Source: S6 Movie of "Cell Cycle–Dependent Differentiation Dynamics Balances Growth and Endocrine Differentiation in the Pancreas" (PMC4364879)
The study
The authors film explants of embryonic mouse pancreas in 3-D and track single cells, to ask how individual pancreatic progenitors contribute to organ growth and to the formation of hormone-producing (endocrine) cells.

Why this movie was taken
It is one of the long recordings made with a reporter for endocrine progenitors. The dorsal pancreas of an E12.5 Pdx1tTA/+; tetO-H2B-GFP; Neurog3-RFP (Ngn3-RFP) embryo was cultured for about 24 h on a fibronectin-coated coverslip, then imaged by confocal microscopy. No drug treatment is described. Green: H2B-GFP in nuclei of Pdx1-lineage pancreatic epithelial cells. Red: nuclear-targeted RFP driven by the Neurog3 promoter, a reporter for endocrine progenitors. White spots are tracking marks added in software, not fluorescence. Left panel: GFP and RFP; right panel: the same field, RFP only. Z-stacks of about 40 µm were taken every 6 min and are shown as 3-D projections. The printed clock (h:min:s) runs from 7:00 to 48:30. Scale bar 20 µm.

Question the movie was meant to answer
What happens over time to the marked cell and to any cells that come from it, and does their reporter signal change?

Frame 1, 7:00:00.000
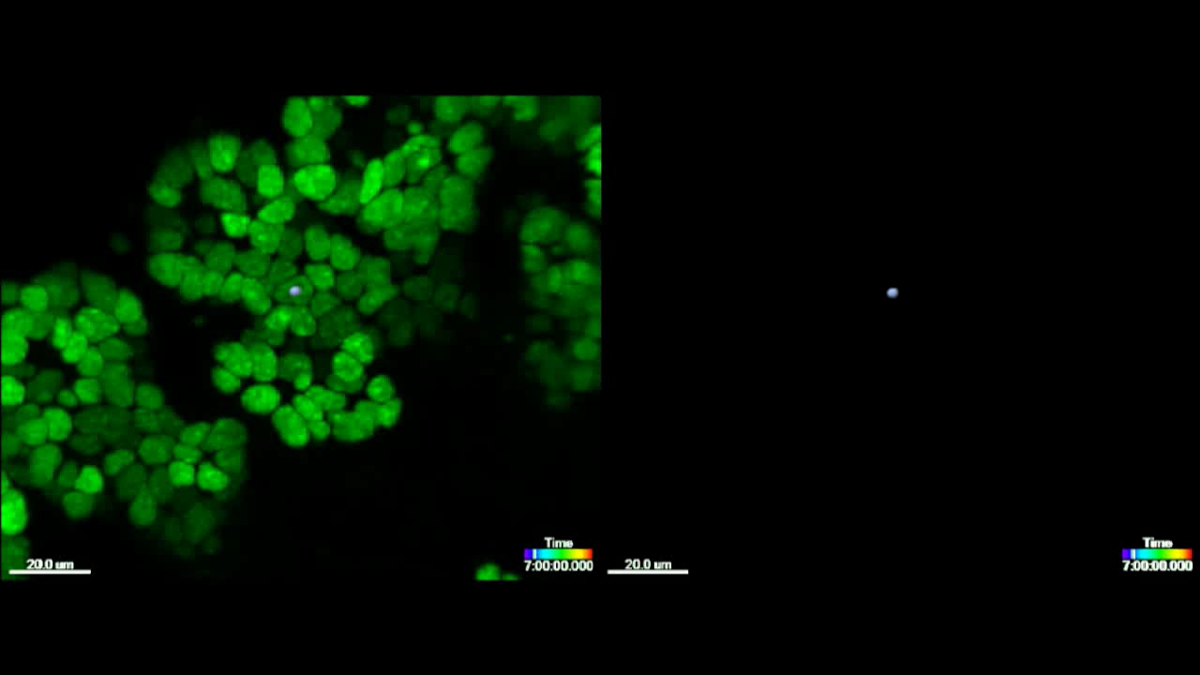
The embryonic pancreas grows as a branching epithelium of Pdx1-expressing progenitors, here seen only by their nuclei because H2B-GFP binds chromatin. The nuclei pack into rounded lobes, some arranged in a rim around a nucleus-free centre, probably where cell bodies or a lumen lie. The dark clefts between lobes probably hold unlabelled mesenchyme, which is known to supply growth signals. H2B-GFP brightness differs from cell to cell, plausibly through uneven tetO activation, dilution by division, or depth in the tissue, so brightness alone does not indicate fate.

From other work, progenitors either keep dividing or switch on Neurog3, which commits them to the endocrine lineage and usually precedes cell-cycle exit; Notch signalling between neighbours restrains that switch. Neurog3-RFP reports promoter activity with a delay, since RFP must be made and mature, and it can outlast the transcription factor itself.

At 7 h, the marked progenitor sits within the epithelium, surrounded by other Pdx1-lineage nuclei, and neither it nor any neighbour shows detectable RFP. The visible population is therefore reporter-negative, though weak or very recent Neurog3 activity could be missed. Following this one cell will test whether it divides, and whether it or each of its descendants turns the reporter on, together or separately.

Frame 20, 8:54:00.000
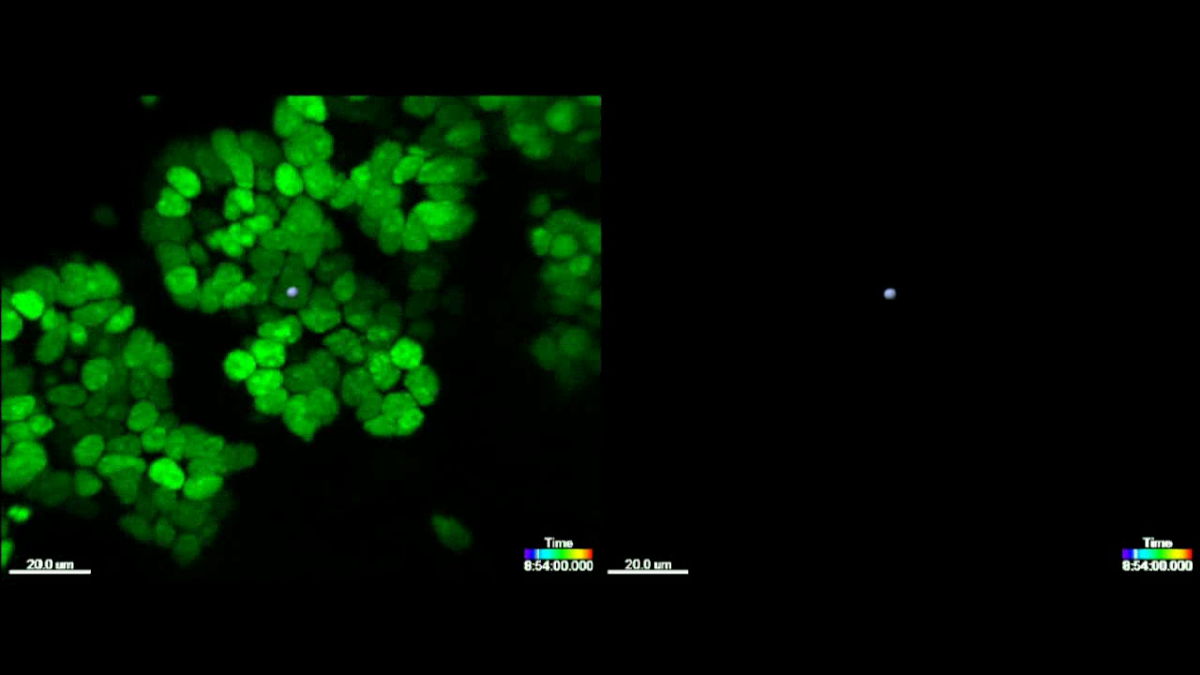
The marked progenitor stays a single, reporter-negative cell for these two hours, while the epithelium around it keeps proliferating and rearranging. Its rather dim nucleus remains in the bridge between the upper and lower lobes, shows no condensed chromatin and carries only one track mark, so it is in interphase. No cell shows RFP, so there is still no sign of endocrine commitment here.

Other progenitors do appear to be cycling: around 7:36 a nucleus in the lower lobe became bright, compact and ragged-edged, as chromosomes do when they condense for mitosis, and it was gone by 8:00. Similar bright clumps now lie beside the nucleus-free centre of the upper lobe; mitosis there would fit the apical divisions known in this epithelium, though fragmenting dying nuclei are not excluded.

Neighbouring nuclei shift and change shape within the hour, and the lower lobe has widened by several micrometres, probably through cell rearrangement more than added cells.

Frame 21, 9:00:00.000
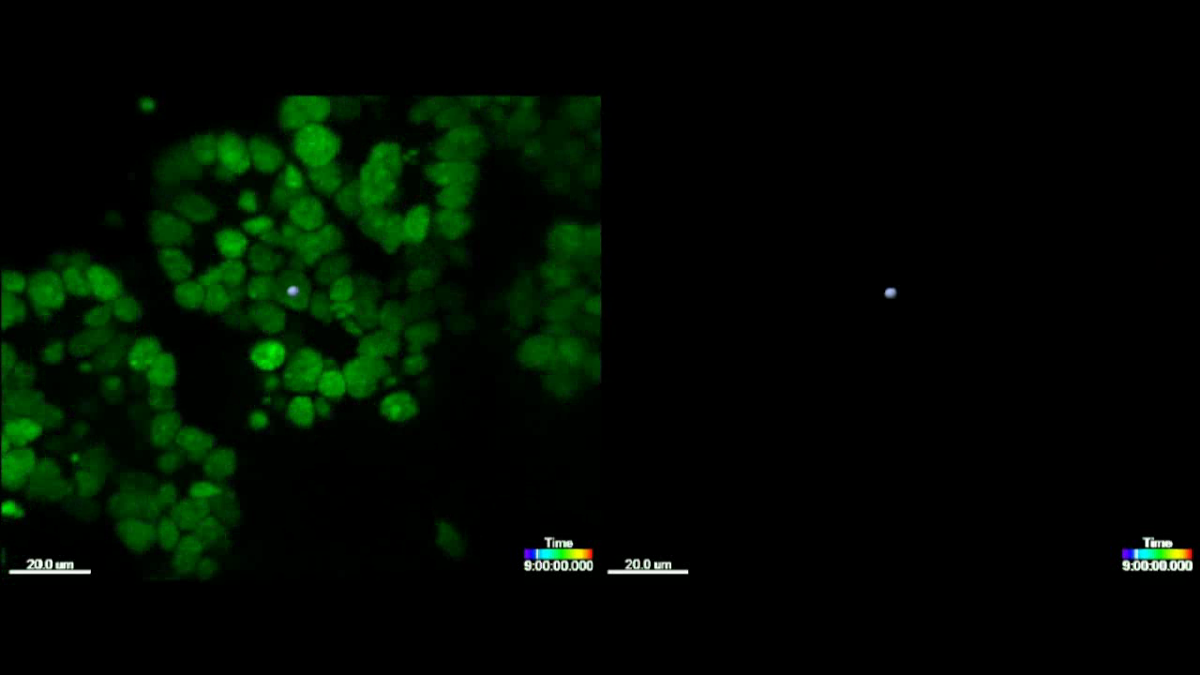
The marked progenitor has not visibly changed: it remains one interphase cell with an intact, dim nucleus, in the same place between the two lobes, and neither it nor any neighbour shows RFP.

Around it, nearly every lobe appears remodelled and dimmer within six minutes. Cells could not exchange neighbours or lose stable H2B-GFP that fast across the whole tissue, so the imaged depth or projection most likely shifted. GFP brightness and lobe size should therefore not be compared across this step.

This view does resolve the architecture better: lower-lobe nuclei border an elongated nucleus-free space just below the marked cell, consistent with a lumen or with the cell bodies around one. The bright clumps in the upper lobe's centre now give way to smaller, separate bodies. Small bodies a few micrometres wide also lie along the lower lobe; they could be nuclear fragments from dying cells or just the tips of nuclei, so the earlier suggestion of mitosis remains unproven.

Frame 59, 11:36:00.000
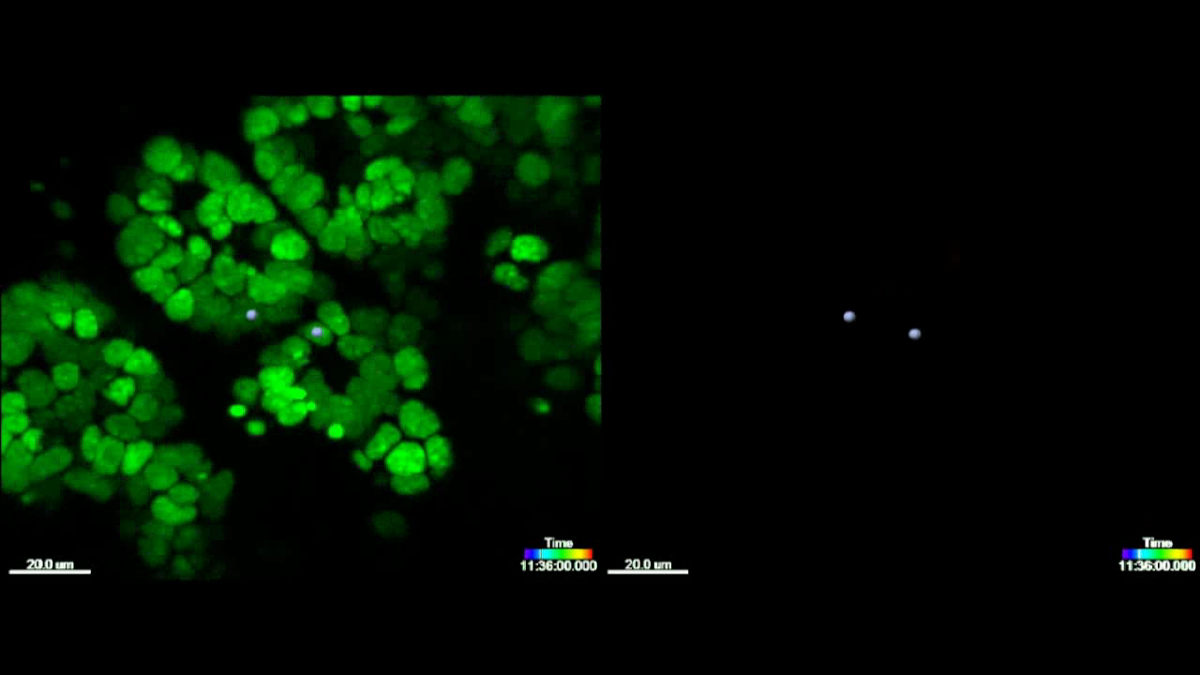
The marked progenitor divides between about 9:18 and 9:30. Its nucleus first becomes coarse and ragged, consistent with chromosome condensation, and two tracked daughters then lie roughly 10 µm apart. So the cell was still cycling, and neither daughter shows Neurog3-RFP by 11:36, about two hours later. The lower daughter looks brighter and more compact, but sisters should inherit similar H2B-GFP, so depth or chromatin compaction probably explains this better than fate.

The daughters separate quickly at division, then drift more slowly to about 17 µm apart. From about 10:18, a cleft deepens where the bridge between the lobes was, leaving one daughter at the edge of each lobe. Epithelial remodelling, perhaps with mesenchyme entering the cleft, probably carries the sisters apart.

Faint RFP appears in unmarked cells nearby from 9:30, persists in one place until about 10:42, and has almost vanished by 11:36. It may be weak Neurog3 activity or cells leaving the imaged depth, but it is too near background to establish commitment.

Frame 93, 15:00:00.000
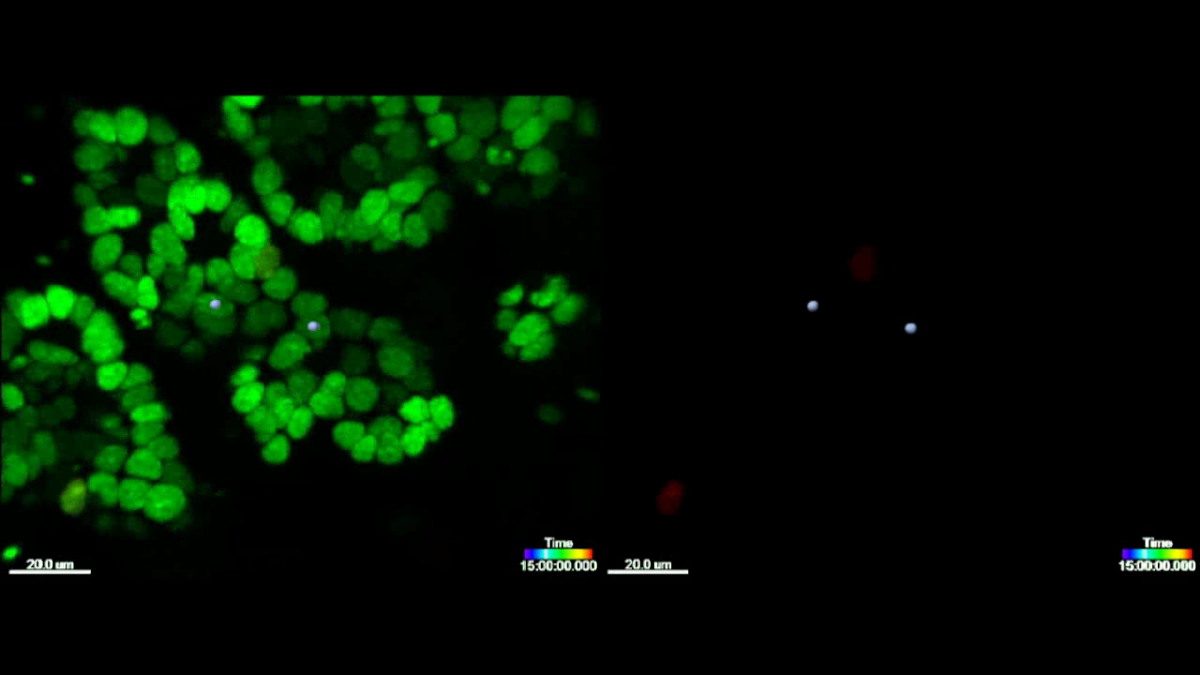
Both daughters stay reporter-negative, interphase cells, now about 5.5 h after their birth, while endocrine commitment begins elsewhere. An unmarked cell in the lower-left lobe shows clear Neurog3-RFP by 13:18 and brightens until about 14:24; a second, near the edge of the upper lobe, is faintly positive from 13:54 and persists. Both also carry H2B-GFP, so these are Pdx1-lineage cells switching on the promoter. Their isolation among negative neighbours fits lateral inhibition by Notch, though this is not tested here.

The sisters move from 17 to 23 µm apart by 12:12, reach about 28 µm, then come back to 25 µm. Nuclei now fill the region between them, so the earlier cleft was shallow or temporary, and mesenchymal entry is less likely; cell intercalation probably keeps them apart. They are now similar in H2B-GFP, so their earlier brightness difference probably did not reflect fate.

Mitosis beside the upper lobe's nucleus-free centre is now clear: a bright rosette of condensed chromatin at 12:12 becomes two compact, separate bodies by 12:18, when a neighbouring nucleus takes the ring shape of prometaphase. Progenitors there are dividing, not only dying.

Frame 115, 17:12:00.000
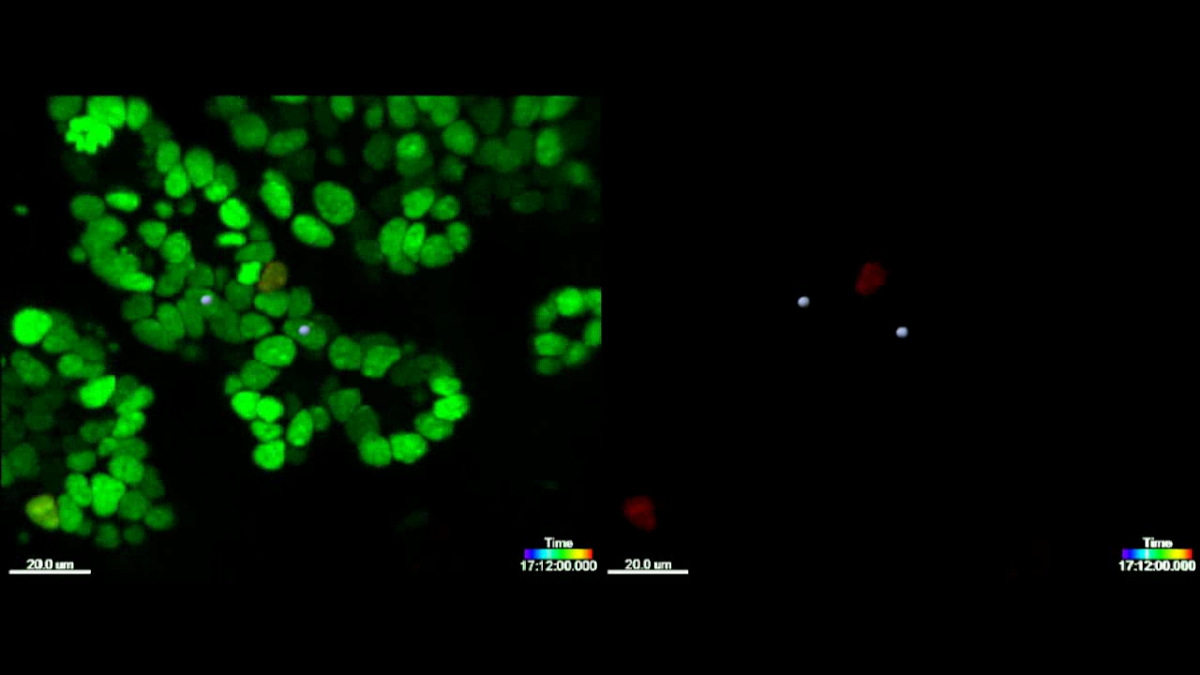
Both sisters remain undivided and reporter-negative nearly 8 h after birth, while the two committed cells outside their clone keep the Neurog3 reporter on. The cell beside the upper lobe intensifies steadily, going from faint to clear RFP by 16:48, whereas the lower-left cell changes little until a modest rise at 17:12. RFP accumulates over hours, so commitment in these cells is being sustained; it has not visibly spread to neighbours.

The sisters draw together from 25 to about 15 µm by 16:48, then separate to about 26 µm by 17:12. Most of that last step is one sister's nucleus moving away while nearby tissue shifts much less. Nuclear migration within the cell is a likely cause, though a tracking adjustment is possible; separation therefore does not steadily reflect cell dispersal.

Nuclei in the lower lobe and the isolated cluster now ring nucleus-free centres more clearly, consistent with epithelium organised around apical lumens, though depth could contribute. A rosette-like nucleus in the upper lobe at 17:12 suggests proliferation continues.

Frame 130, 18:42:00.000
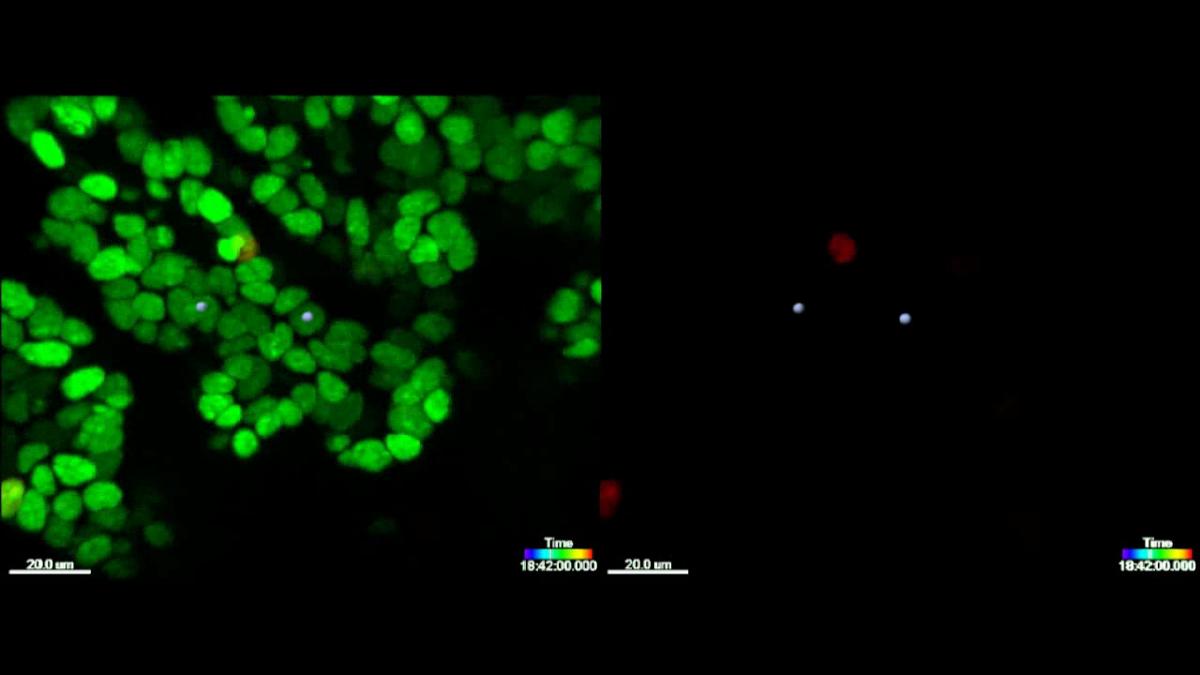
Both sisters remain undivided and reporter-negative about 9 h after birth, so neither shows endocrine commitment. The sister nearer the upper lobe now has a large, round, smooth-edged nucleus, clearly in interphase; this could be growth toward another division, but size alone cannot show that. The sisters move from about 26 to 32 µm apart by 17:42–18:00, then return to about 27 µm by 18:42, more like back-and-forth nuclear movement and tissue flexing than steady dispersal.

Another progenitor completes mitosis between the upper lobe and the neighbouring cluster. Its large oval nucleus condenses by 17:18, forms a plate-like bar at 17:24, and by 17:36 has split into two compact chromatin bodies that stay separate at 17:42. So chromosome condensation to separation takes roughly 20 minutes here. Another ragged nucleus appears in the lower-left lobe around 18:12–18:24.

The two Neurog3-RFP cells stay positive. The upper one shifts several micrometres along its lobe's border; its visible nuclear area briefly halves at 18:24 and recovers within minutes, too quickly for stable RFP turnover, so overlap or depth probably explains it. The lower-left cell is partly leaving the field, not losing its reporter.

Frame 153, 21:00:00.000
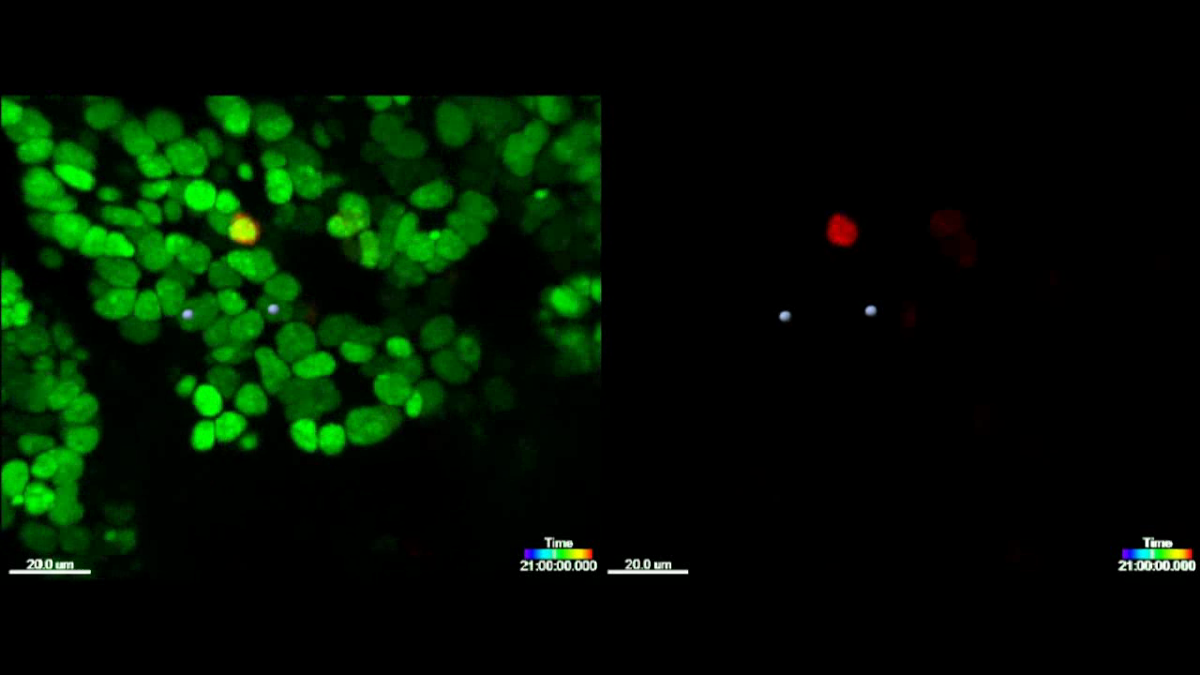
Endocrine commitment is appearing in more of the epithelium, but still outside the marked clone. Both sisters remain undivided and reporter-negative about 11.5 h after birth. The committed cell beside the upper lobe accumulates more RFP, consistent with sustained Neurog3 promoter activity; a bright H2B-GFP nucleus overlapping it accounts for much of its changed appearance in the merged view.

In the neighbouring cluster, weak RFP becomes clear by 19:06 and persists, resolving into two adjoining signals by 20:36–21:00. These may be two neighbours or sisters activating Neurog3 together, so commitment is not always isolated as lateral inhibition would predict. A fainter spot near one sister comes and goes, and does not coincide with her nucleus. The lower-left positive cell drops out after 19:30, most likely by leaving the field.

The sisters close from about 27 to 21 µm by 19:48, then hold. Progenitors elsewhere still divide: a rosette-like nucleus appears in the lower-left lobe at 19:06, and an upper-lobe nucleus looks condensed at 19:30, with compact bodies there by 19:48.

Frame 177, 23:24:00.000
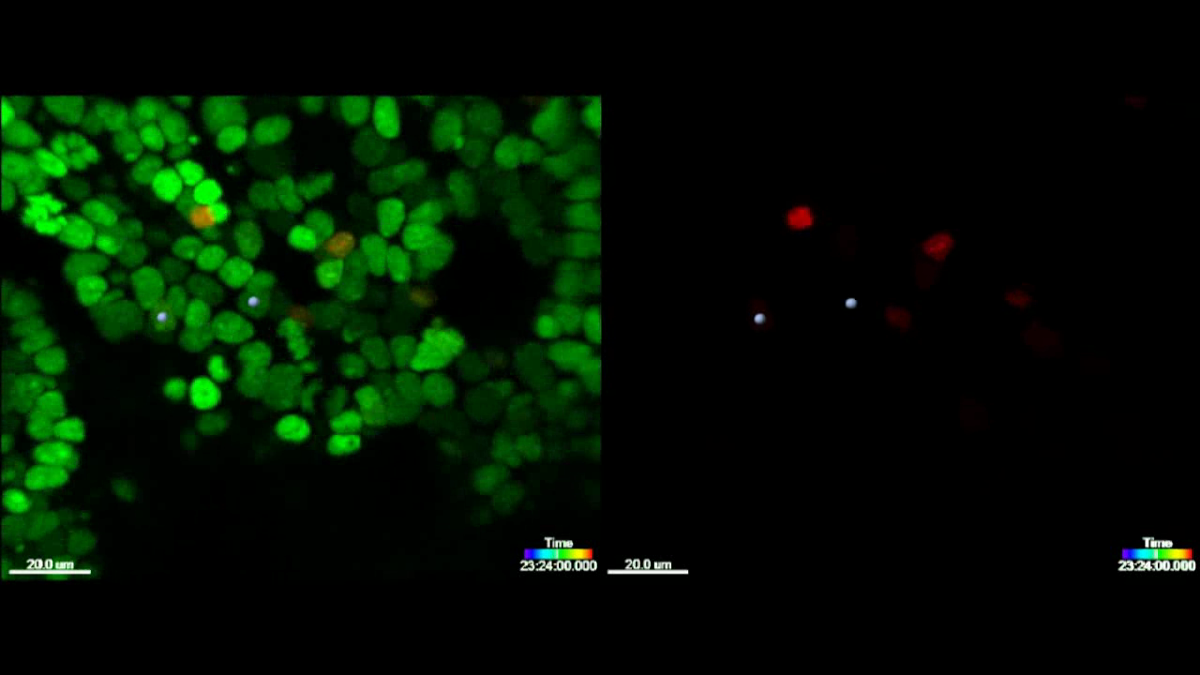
Endocrine commitment now seems to be starting inside the marked clone, and in only one sister. About 13 h after birth, the sister farther from the RFP-positive neighbour begins to show Neurog3-RFP: her nuclear signal first rises above background at about 22:18–22:36 and is weak but clear by 23:00–23:24. The other stays negative, and both remain undivided, 21–25 µm apart. RFP lags promoter activity, so the switch probably began earlier; the signal has lasted about an hour and must persist to confirm it. The sisters may have diverged in fate, or simply differ in timing.

Outside the clone, commitment broadens. The doubtful spot beside the negative sister is now a persistently positive cell. Another cell appears at 21:24, and one of the paired cluster cells brightens from 22:36 while its partner stays faint, so the pair is not activating equally. The oldest positive cell shrinks most at 23:06 and recovers partly, more likely overlap or depth than reporter loss.

Progenitors still divide: a lower-lobe rosette at 23:00 gives way to two compact nuclei by 23:24, while other nuclei become ragged.

